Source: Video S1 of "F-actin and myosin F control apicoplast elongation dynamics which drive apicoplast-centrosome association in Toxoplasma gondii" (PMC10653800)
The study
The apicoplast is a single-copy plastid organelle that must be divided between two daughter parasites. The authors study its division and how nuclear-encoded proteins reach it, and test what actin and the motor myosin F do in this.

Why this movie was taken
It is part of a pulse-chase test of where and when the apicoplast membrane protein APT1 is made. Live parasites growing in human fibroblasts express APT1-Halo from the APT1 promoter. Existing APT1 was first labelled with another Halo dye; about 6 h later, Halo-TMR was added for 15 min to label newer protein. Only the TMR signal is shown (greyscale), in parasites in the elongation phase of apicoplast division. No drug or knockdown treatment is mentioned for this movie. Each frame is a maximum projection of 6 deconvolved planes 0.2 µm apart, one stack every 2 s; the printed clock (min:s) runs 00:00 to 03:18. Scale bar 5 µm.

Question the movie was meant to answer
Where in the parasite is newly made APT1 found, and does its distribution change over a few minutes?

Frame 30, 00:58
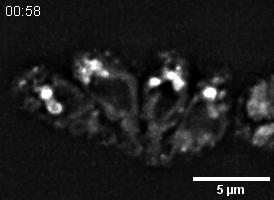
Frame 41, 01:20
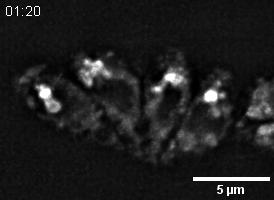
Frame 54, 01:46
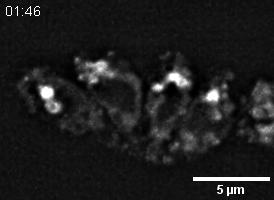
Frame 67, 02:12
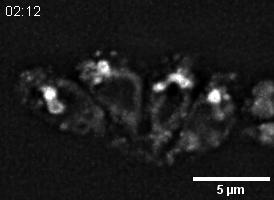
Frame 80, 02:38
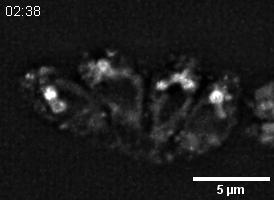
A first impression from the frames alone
A faint APT1 stalk with a wider end links the plastid to the region over the nucleus, then becomes diffuse. Seen: a hazy patch on this side is present from the start. It takes a stalk-and-bulb form from about 00:56, is a continuous stalk about 1 µm long at 02:32-02:44, and is diffuse by 03:04. Known: the ER and Golgi lie near the apicoplast, ER-apicoplast contacts have been reported, and plastids can branch. Inference: it may be a thin plastid tubule depleted in APT1, an ER strand or exit site abutting the plastid, or Golgi-associated membrane. If it is ER or Golgi, it is a candidate place for new APT1 to be handed over.

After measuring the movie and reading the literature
New APT1 patch lies between plastid and nucleus
In one of four parasites, newly made APT1 forms a dim patch with a stubby bridge towards the plastid, over the nucleus; it is there for the whole movie and is most simply a piece of the ER or nearby Golgi, though no marker was imaged to prove it.

What cannot be tested comes first. The movie has one label, projected from six planes, with no ER, Golgi or plastid-lumen marker and no bleaching. So the identity of the structure, membrane contact and passage of APT1 are all untested.

What is seen: in 1 of 4 parasites, newly made APT1 forms a dim patch about 1.0-1.4 µm from the plastid centre, on the nuclear side, joined to the plastid by a short faint bridge. After alignment on the plastid, grey level on the bridge is 82-88 in frames 51-80, against 15-21 over the nucleus and 42-55 on the other flank.

The first reader's time course is only partly right. Signal is there from frame 1 and in 100 of 100 frames by a permissive test that I did not run on stalk-free controls. Around frames 20-30 a neighbouring hazy patch fades, which isolates the bridge. The neck is strongest in frames 76-80 but not unique to them. The patch ends dimmer, not gone: relative to basal ER it goes from about 2.0 to 2.6 and back to 2.1. These ratios compare a maximum with a mean, so they exaggerate its excess over ER; and bleaching, focus and real loss cannot be separated. The width, 0.34-0.55 µm, is near the optical limit, so an unbroken neck is not proof of contact.

The simplest identity, by inference, is ER or thickened nuclear envelope beside the plastid. The authors report ER-like new APT1 in about 90% of dividing vacuoles, and Fig 1D arrows such a patch next to a plastid, without matching old APT1. Several things speak against certainty: the relative rise and fall is not simple bleaching of one ER pool; three parasites with labelled ER show no clear stalk; and motion did not discriminate. Golgi or an exit site is possible, as the Golgi commonly abuts the plastid. A dim plastid branch is less likely because clear branches are about as bright as the plastid, but a dim smear beside a plastid in S4 DMSO and haze in S5 IAA keep it open. None of the five other movies carries the TMR label, so there is no repeat.

The nearest known results are the source paper itself and the ER-apicoplast contacts and ER extensions of PMC8490419; contiguity is an old proposal. What is left as new is a three-minute record of one patch in one parasite. I score it as an ordinary case of known ER-like APT1 beside the plastid, with a small chance that it marks a hand-over site.

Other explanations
1. Golgi or ER-exit-site membrane, about 20%. For: compact, in the expected place beside the plastid. Against: FtsH1-Golgi overlap survived brefeldin A and was read as closeness only, and vesicles persisted when Golgi function was blocked (FtsH1/ATrx1, not new APT1). No Golgi marker here. 2. Thin plastid branch low in APT1, about 12%. For: elongating plastids branch; in S4 DMSO a dim smear projects from one plastid (frames 40-120), so dim material next to a plastid does occur with EmGFP. Against: the clear branches there are about as bright as the plastid; the Fig 1D old-APT1 label does not fill the ER-like patch. 3. Vesicle(s) parked beside the plastid and joined by blur, about 5%. For: a vesicle-like spot sits at +90 deg. Against: it lasts over 3 min. 4. Projection or deconvolution artefact for the whole patch, about 3%; much likelier for the unbroken neck. Motion did not discriminate: bulb-plastid step correlation 0.31 (y), 0.06 (x); scatter 0.08/0.09 µm in plastid frame, 0.11/0.07 µm in cell frame.

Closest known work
Nearest opened: PMC10653800, the source: same movie, ER-like new APT1 including beside the plastid; no stalk or time course. PMC8490419 (opened, passages): numerous ER-apicoplast contacts by EM and 'specific extensions of the ER membranes' near the plastid; no APT1 cargo, not followed live. PMC4219833 (opened, passages): apicoplast membrane-protein vesicles near or merging with the plastid, Golgi close to plastid, ER-plastid contiguity listed as a proposed route; fixed cells. PMC13484684 (listed, not opened): contact-site proximity labelling. Tomova 2009 electron tomography: seen only as a reference, not read. Left as new: only the 3-minute record of one TMR-positive patch and bridge in one parasite.

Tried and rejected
First plastid track sat on the bulb in roughly frames 1-25; replaced. Onset at 00:56 rejected: signal from frame 1. Disappearance by 03:04 rejected: dimming with a partial relative drop. Decay constants not used: bulb tau 345 or 769 s depending on range. Motion coupling gave no answer. Other parasites: leftmost none; second an early hazy bulge only; third labelled nuclear-rim legs meeting the plastid; not counted as repeats. EmGFP movies judged by eye on sampled frames: no nuclear outline, but dim smears or haze exist near plastids in S4 DMSO and S5 IAA, so I withdraw the claim that no dim patch occurs there. Not run: the stalk test on stalk-free directions and cells.

